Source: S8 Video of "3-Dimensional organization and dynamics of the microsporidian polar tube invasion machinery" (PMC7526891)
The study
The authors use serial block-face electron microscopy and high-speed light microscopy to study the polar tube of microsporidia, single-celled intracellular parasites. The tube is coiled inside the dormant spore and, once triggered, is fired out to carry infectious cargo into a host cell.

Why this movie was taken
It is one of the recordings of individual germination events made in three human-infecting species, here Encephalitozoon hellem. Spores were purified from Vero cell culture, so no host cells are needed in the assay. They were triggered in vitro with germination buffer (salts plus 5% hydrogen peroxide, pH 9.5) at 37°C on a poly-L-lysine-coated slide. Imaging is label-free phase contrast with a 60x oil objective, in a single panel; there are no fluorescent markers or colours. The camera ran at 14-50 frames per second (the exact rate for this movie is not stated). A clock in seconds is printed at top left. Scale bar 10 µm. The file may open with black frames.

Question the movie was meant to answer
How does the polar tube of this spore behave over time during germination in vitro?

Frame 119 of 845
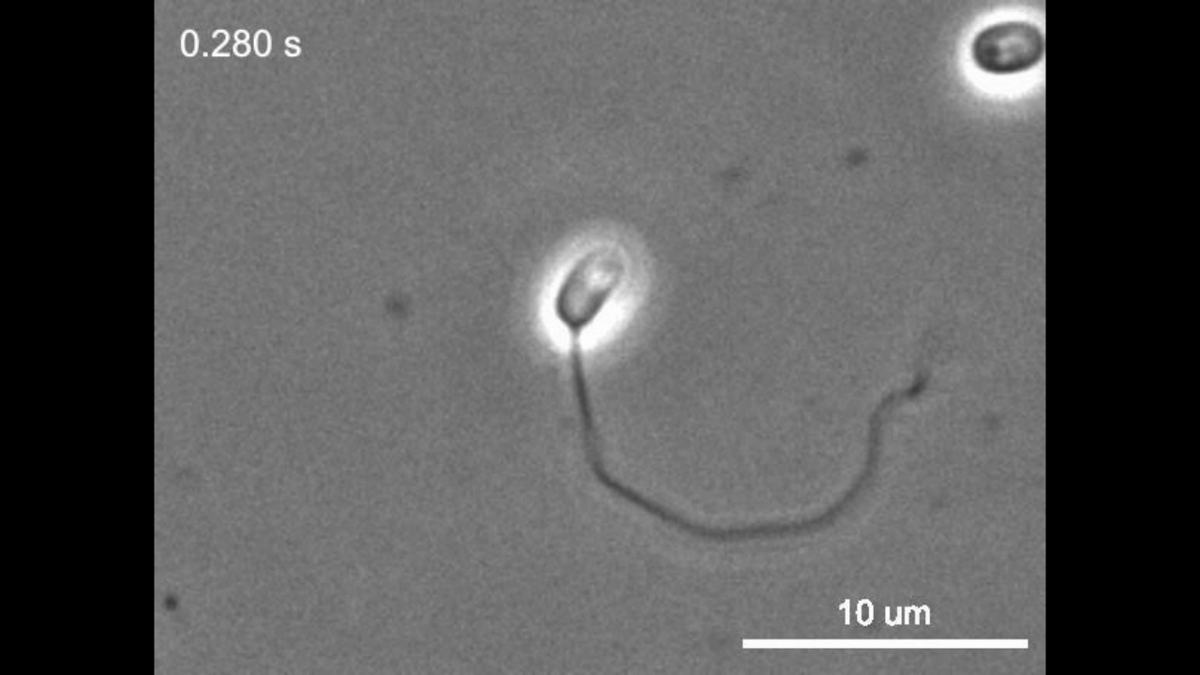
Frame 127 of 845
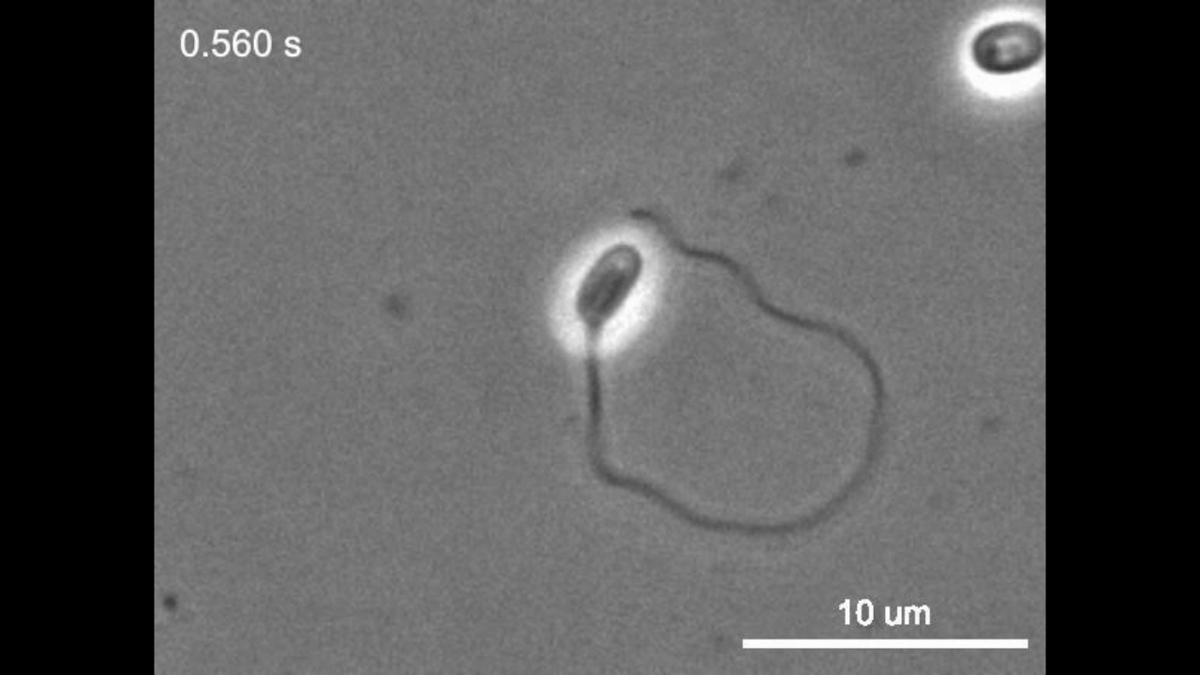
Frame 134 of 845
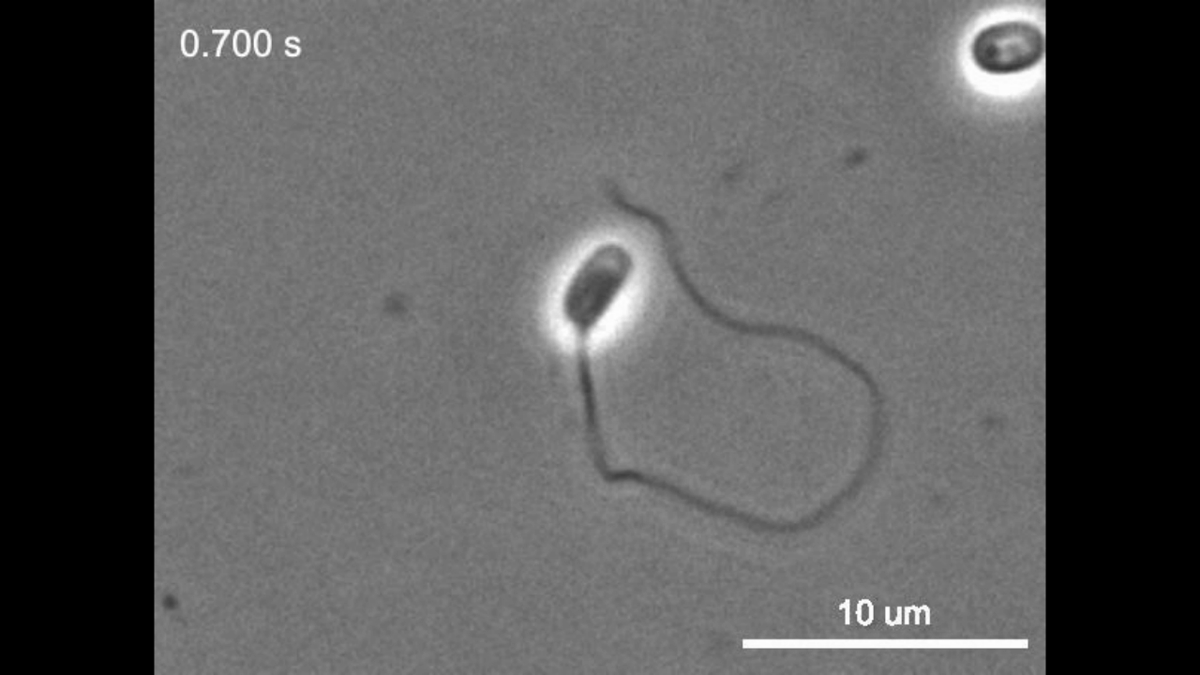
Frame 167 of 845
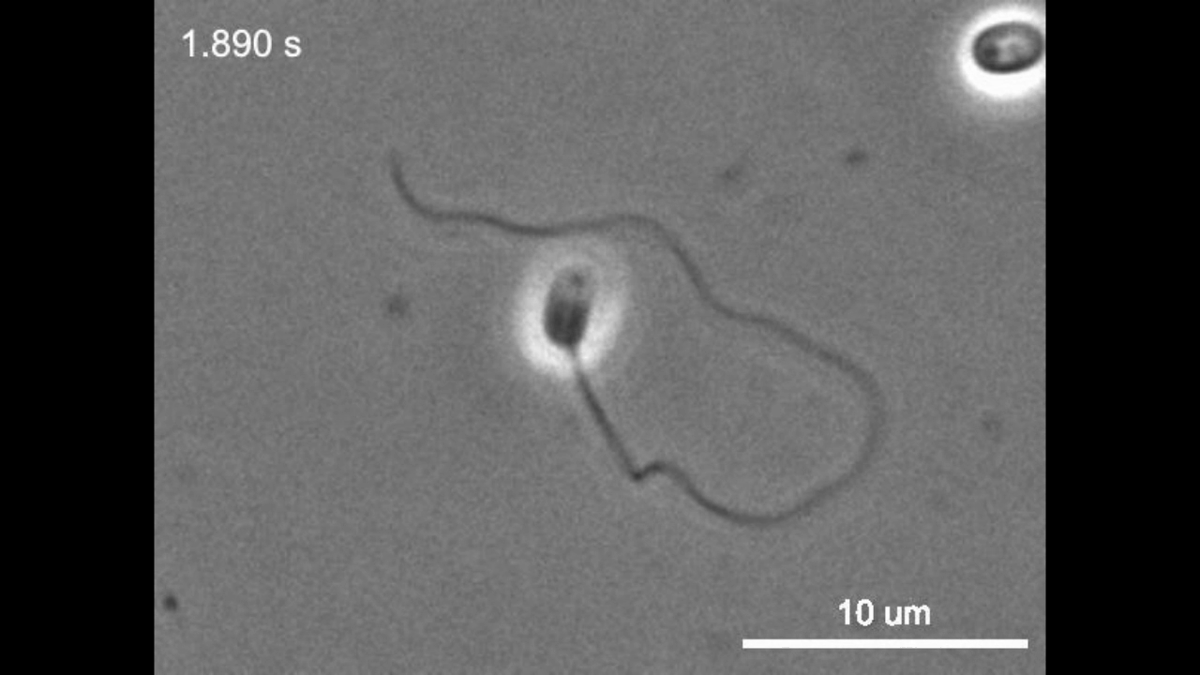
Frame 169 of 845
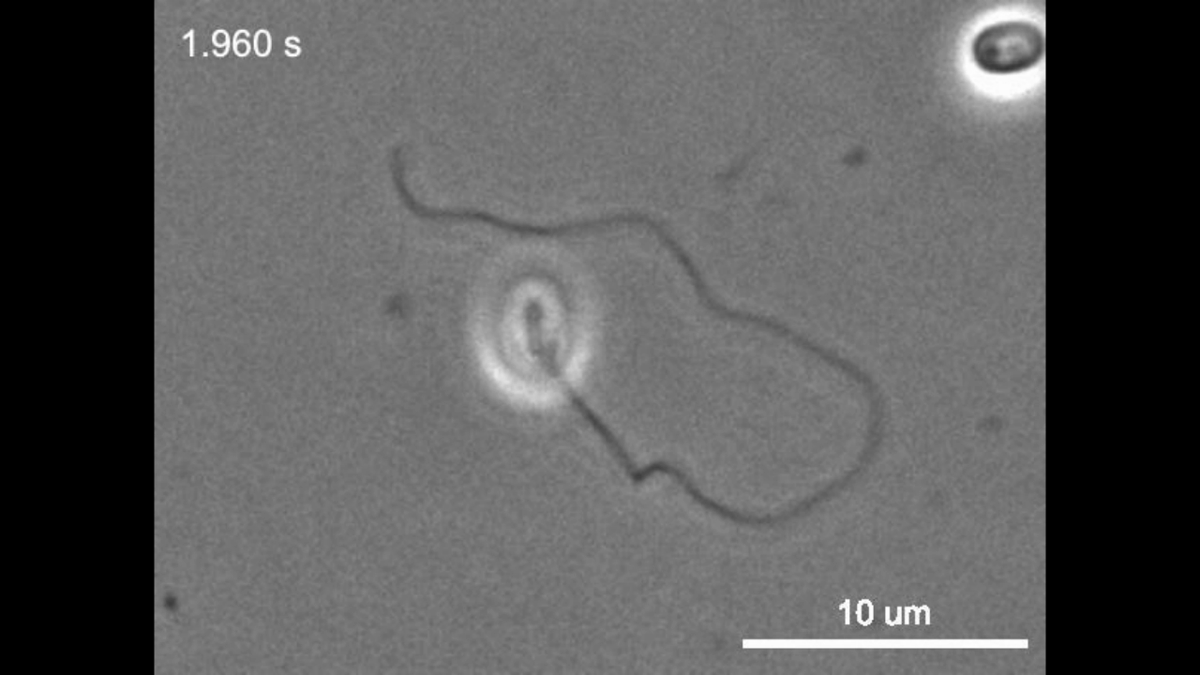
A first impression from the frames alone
The fast phase ends at about half of a complete tube length, where eversion predicts that cargo must first enter the tube. Seen: the tube measures about 20 µm at 0.280 s, 26 µm at 0.350 s and only about 29 µm at 0.490 s. Complete E. hellem events cited in the notes reach about 53 and 58 µm, and half of that is about 26-29 µm. Geometry: if a tube of length L everts at its tip without stretching, the uneverted part inside the spore is L minus twice the external length. The last stored tube therefore leaves the spore at L/2, and bulky contents must follow it into the lumen from then on. Inference: the drive may fail at cargo entry, through a jam or a sudden rise in resistance, and not at a random length. The notes compare final lengths but do not make this link. One event and an assumed L mean it could be coincidence.

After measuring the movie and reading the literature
Misfiring parasite tube slows near half length
In one failed firing, the microsporidian's tube shot out to about 26-28 µm and then crept on to about 37 µm; the slow-down falls near half of a normal tube length, but nothing in the movie shows that infectious contents jammed there.

A microsporidian infects by firing a coiled tube from its spore and sending its contents through it. This movie shows one Encephalitozoon hellem spore whose tube emerges but delivers no visible cargo. The first reader noticed that fast growth ends near half of a normal tube length and proposed that firing fails when cargo must enter.

The deciding tests could not be run: no nuclei are labelled, and there are no length curves for other E. hellem misfires. The cause is therefore untested.

The measurement holds in this one event. The tube is 9.4 µm long at 0.21 s, 20.3 at 0.28, 26.0 at 0.35 and 28.4 at 0.49 s. Speed falls from 156 to 81 to about 17 µm/s. It then creeps to about 37 µm by 1.8 s and stays there. With 70 ms between images, the change of pace lies between about 20 and 28 µm. Repeated playback frames do not explain it.

The half-length argument needs a tube that does not stretch, but the source paper reports 22 µm packed and 53 µm fired. Stored tube could run out anywhere from about 15 to 27 µm (inference). The spore darkens from the first moment of firing, and a similar dark front appears in a successful spore, so neither marks cargo entry.

Comparisons are mixed. One of four other movies, S6, has a similar knee, at 24 µm, yet delivers cargo; S4 and S9 do not, and S7 was judged by eye. Of 11 published complete curves read by eye, 3 have knees at 0.40-0.60 of full length. The rest are scattered, although the median of the nine informative knees is 0.53 and speed falls by mid-length in 7 of 11. Those last two results speak against a pure coincidence. Three published incomplete E. hellem tubes end at about 38, 49 and 50 µm, away from half.

The source paper already shows this event as a kymograph, and states that eversion lets cargo in only after 50% extension, supported by nuclei in another species. A later paper repeats the prediction and finds nuclei retained in incompletely fired spores. I did not find the direct link between a misfire's slow-down and cargo entry; S9 Fig was not opened.

My judgement is a weakly driven discharge that decays (55%). Resistance at cargo entry remains possible (20%). Faster recordings of many misfires with labelled nuclei would decide.

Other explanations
1. Cargo entry raises resistance or jams near half length (first reader; about 20%). For: A. algerae nuclei enter at about 50% extension; knees at 0.43 (#17), 0.49 (#18) and 0.53 (#14) in 3 of 11 complete traces, and S6 directly (S6 and #17 may be the same event); eLife 2024 found nuclei retained in 50 of 50 incompletely germinated spores. Against: the spore darkens from the first firing frame, giving no cargo mark; a dark front remains at the tube end of this spore but also appears in successful S4. The no-stretch premise conflicts with Fig 4H: 22 µm inside, 53 µm outside. If the tube lengthens 2.4-fold only on everting, stored tube runs out at about 15.5 µm outside; if on leaving the spore, at about 26.5 µm (my arithmetic).
2. The fast component is the packaged length (about 22 µm) and the slow part is later lengthening of the wall (about 10%). For: fast amplitude 23 µm. Against: one event; late gain is beyond the loop apex, not evenly spread; complete tubes pass 22 µm at speed.
3. Mechanical hindrance by surface, kink or defective packing (about 10%). For: a kink sharpens near the spore at about 0.6-0.7 s. Against: it appears after the slowing; the authors saw no tangled tube ends in E. hellem.
4. Focus or projection artefact (about 5%). For: the tip is blurred at 0.42 s. Against: slow growth persists through many in-focus frames.

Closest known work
Nearest: PMC7526891 (source, opened): same event in S10A and the same 50% cargo-entry rule from A. algerae; does not, in what I read, link a misfire's slow-down to half length.
PMC10942582 (eLife 2024, passages opened): models eversion with inner overlap vanishing halfway, cites Weidner et al. and the source for nuclear translocation not starting before 50%, predicts cargo cannot enter before half ejection, and finds nuclei retained in incompletely germinated A. algerae spores. Differs: other species; no live misfire curve in the passages read.
PMC10931468 (PLoS Biol 2024, passages opened): V. necatrix length curves; 9% of events without sporoplasm ejection, excluded.
PMC10865828, PMC10381864, PMC10468886: seen in searches only, not opened.
Left as new: only the measured two-pace curve of one E. hellem misfire and its position near half length; the cause is untested.

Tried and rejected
Duplicated playback frames as the cause of the stall (rejected). A complete stop at half length (rejected: growth continues to about 37 µm). Spore darkening as a cargo-entry marker (rejected: it starts with the first firing frame, a check, and occurs in S4). A sharp cluster of knees at 0.5 in complete events (not found: 3 of 11 within 0.40-0.60, though the median of nine informative knees is 0.53; values read by eye, many coarsely sampled). Nine of the 20 S6 Fig traces were not fitted, mostly because they have too few points. S7 inspected by eye only. Not testable here: nuclear entry in this spore, and knee lengths of the other two incomplete E. hellem events.

